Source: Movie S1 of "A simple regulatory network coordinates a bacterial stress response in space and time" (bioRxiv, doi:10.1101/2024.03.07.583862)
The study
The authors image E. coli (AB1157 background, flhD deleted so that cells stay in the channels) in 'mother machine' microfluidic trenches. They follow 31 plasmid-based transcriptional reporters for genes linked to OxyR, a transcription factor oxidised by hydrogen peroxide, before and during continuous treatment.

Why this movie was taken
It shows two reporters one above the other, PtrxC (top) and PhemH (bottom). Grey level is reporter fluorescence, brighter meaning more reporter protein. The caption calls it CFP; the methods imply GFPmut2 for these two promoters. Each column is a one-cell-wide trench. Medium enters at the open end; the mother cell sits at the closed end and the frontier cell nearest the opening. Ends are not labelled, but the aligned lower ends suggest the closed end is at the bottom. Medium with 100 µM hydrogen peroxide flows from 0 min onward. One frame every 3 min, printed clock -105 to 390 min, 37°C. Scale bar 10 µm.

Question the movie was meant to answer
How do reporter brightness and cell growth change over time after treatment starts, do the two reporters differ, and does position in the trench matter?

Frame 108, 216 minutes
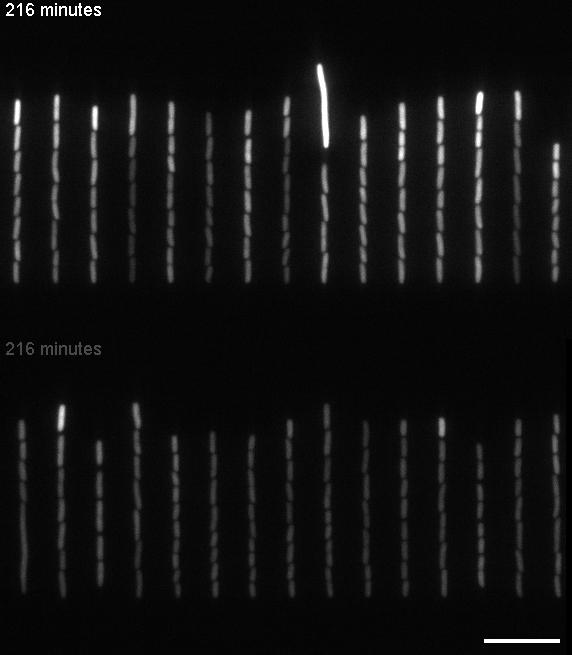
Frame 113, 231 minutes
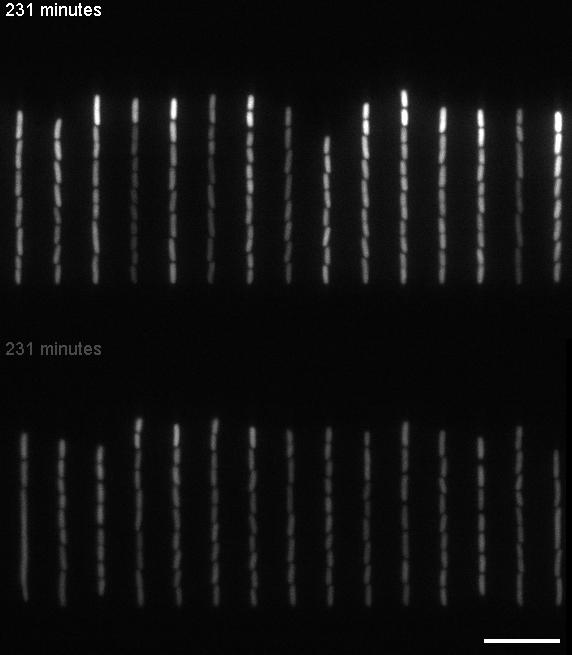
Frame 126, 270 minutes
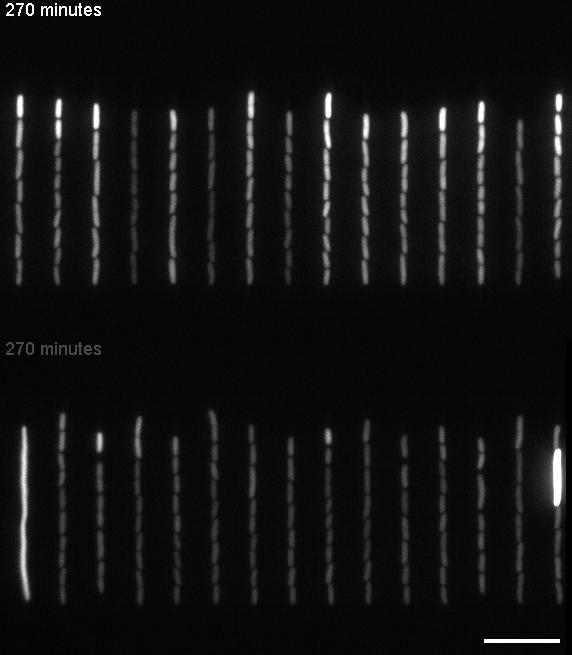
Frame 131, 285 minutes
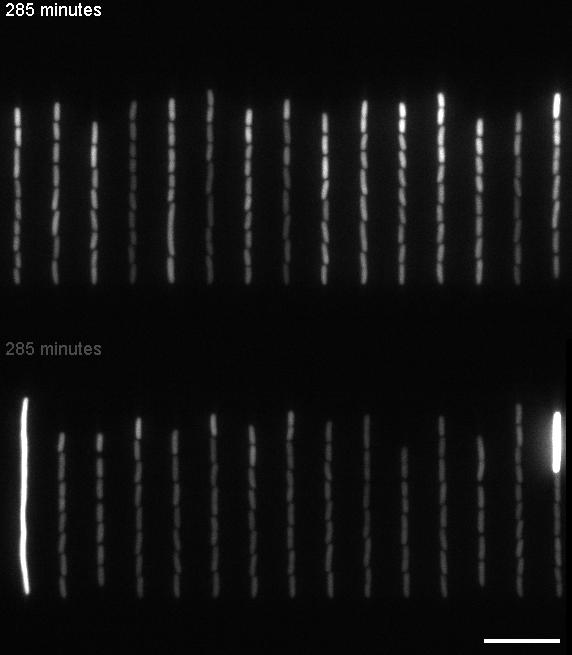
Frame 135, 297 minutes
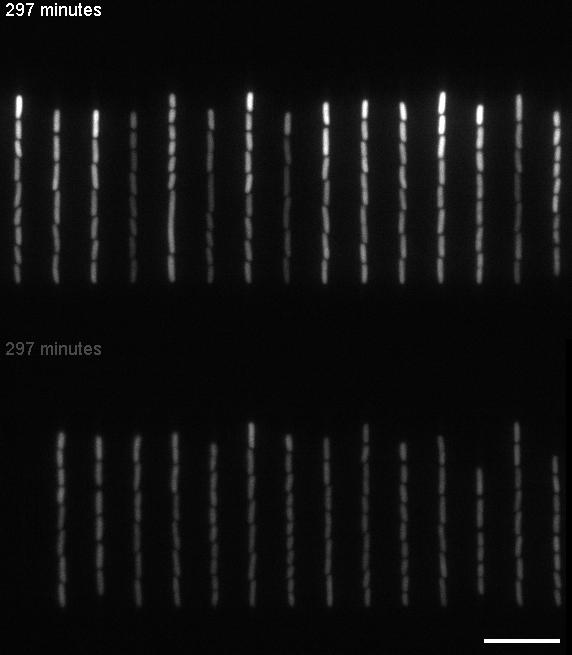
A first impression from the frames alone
A mother stops dividing while still dim, then fires hemH strongly about half an hour or more later, slows, and is lost. Seen: the mother is an undivided filament that grows at a near-normal rate while dim up to about 231 min. It brightens slowly while other cells still stand between it and the medium (about 60% up by 252 min), steepens once uncovered near 255 min, and is very bright by 270 min. Its doubling time lengthens from about 45 to about 85 min. Other PhemH mothers stay flat. Inference: the division block comes before the stress response, so strong induction did not cause it. The mother begins as the most shielded cell, so frontier exposure is not a sufficient trigger. DNA damage with SOS, or a damaged old-pole lineage, is possible but not reported.

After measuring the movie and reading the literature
Filament forms dim, then lights up stress reporter
One bacterium deep in its channel under constant hydrogen peroxide stopped dividing but kept growing for about an hour at ordinary brightness; its oxidative-stress reporter rose strongly only around the time its last shielding neighbours were lost, and it was then pushed out of the channel.

What cannot be tested here comes first: there is no SOS reporter, peroxide probe or membrane dye, so the cause of the division block is unknown, and the detailed case is one cell (1 of 15 PhemH mothers).

The event is real. The trench 1 mother passes the usual division length (28 px) at about 156 min, does not divide, and grows to 211 px by 285 min. For about an hour its reporter (37-51 grey levels; others average 44-47) and growth (doubling 40 min; others 38) are ordinary. From about 225-230 min growth slows and brightness climbs, steeply from about 250 min. It is pushed out after 294 min.

Movie S3, captioned Prna1-CFP, is the same field as this panel: it registers frame by frame and contains the same filament and empty trench. It supplies a constitutive marker in the same cell, and this narrows the first reader's claim. Between 183 and 237 min both colours rise alike (1.5 and 1.4 times), so the early climb under cover is largely passive. A reporter-specific rise is clear only from about 243-255 min, around the loss of the last barrier cell at 255. By 291 min GFP is up 8.6 times and the marker 2.7 times, an excess of about 3- to 4-fold.

So the order holds: a strong response did not precede the block, which began behind six cells. But uncovering remains a good explanation of the strong rise. Brightness leaves the range of normal cells with an equally forward tip only after about 258 min. It then exceeds ordinary frontier cells, which exposure alone does not obviously explain.

The order lengthening, then brightening is also seen in three PtrxC filaments, one PhemH long cell and one PgrxA filament in delta-katG. It is not a rule: 2 of 2 PfhuF filaments do not brighten, several moderately long PtrxC and PhemH cells stay flat or fall, two S4 calls fall, and one PtrxC cell brightens without being long. The PtrxC filaments end no brighter than the brightest ordinary near-frontier cells. An untreated long PhemH cell brightened 2.3-fold, marker 1.65-fold.

The passages searched in the preprint do not mention filaments, and plotted mother traces stop at 200 min; eight figures were checked by caption only. The same laboratory has reported filamentation with escape at this dose and reporter rises on barrier loss. Inference: this is those two known effects in one cell, with a final excess unexplained.

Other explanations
(1) Slower growth only, passive accumulation: explains most of the early rise under cover (both colours up 1.4-1.5 times by 237 min) but not the end (3-4 fold excess); as the sole cause 10%. An UNTREATED PhemH cell in trench 6 (24 to 50 px, -81 to -18 min) has GFP 2.3 times and mKate2 1.65 times its trench-mates, so modest brightening of long cells needs no added peroxide. (2) Plasmid copy rise, the reporter being on pSC101: the paper models copy number rising when growth slows. 0 of 2 PfhuF filaments on the same vector brighten (118 to 107; 122 to 92), weak evidence because PfhuF is repressed under stress; 12%. (3) Internal damage or failed scavenging in the filament induces hemH beyond what exposure gives: fits the final excess; no SOS or peroxide probe; 13%. (4) Strong stress response causes the block: excluded for the immediate order in this cell, but the same mother had a small pulse (about 30 to 50) at 0-20 min, so delayed damage is open. (5) Chain of septate cells: no constriction in two cytoplasmic colours; a membrane dye is needed. (6) Focus, display or splice artefact: neighbours flat, second channel agrees; rejected.

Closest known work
PMC9827559 (opened in passages; same laboratory and dose): mother cells are lost by growth arrest, lysis or 'extreme filamentation that caused the escape of the cell from the growth channel' (Fig EV1), and a PrecA SOS reporter pulses at about 100 min and returns to base after 4-5 h. Same: filamentation and escape. Differs: in the passages read, no OxyR reporter is aligned to the missed division, and mortality is raised in the early lag, whereas this block starts at about 160 min. PMC10935545 (opened in passages): PgrxA level follows barrier cells; each lowers peroxide 32%, and losing one raises the reporter. Same: the uncovering effect. Differs: those passages do not treat filaments. PMC8123628 (abstract in a check, opened): SulA overexpression raises soxS and causes lysis, a precedent for division block before redox response, in another regulon. PMC6968986 (abstract only): filaments in peroxide-treated cultures. Left as new: only the timing of a hemH reporter against a missed division in one filament, and its final excess over frontier cells.

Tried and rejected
Artefacts: neighbours flat in the same frames; no repeated frames; saturation from about 276 min, so ratios use unsaturated flanks. Results against a general 'filaments brighten' rule: PtrxC trench 5 at 63-81 min (67 px) 85 to 90; PtrxC trench 14 at 75-99 min (67 px) 113 to 115; PhemH trench 9 untreated (61 px) 37 to 35; PhemH trench 13 at 15-24 min 168 to 99; the two S4 calls that fall and the S2 filaments. Some of these automatic calls may be merged neighbours. The three PtrxC filaments end at about 228-247, near the 99th percentile of ordinary PtrxC cells one behind the frontier (245, clipped), so they repeat the order but not an excess. A PtrxC trench 14 cell brightens behind other cells at 375-390 min without being a long filament, so filament length is not required for brightening. PhemH trench 15 lengths merge saturated pixels: supporting only. S5 and S6 long-cell calls and S2 x=410 rejected as unsplit cells.

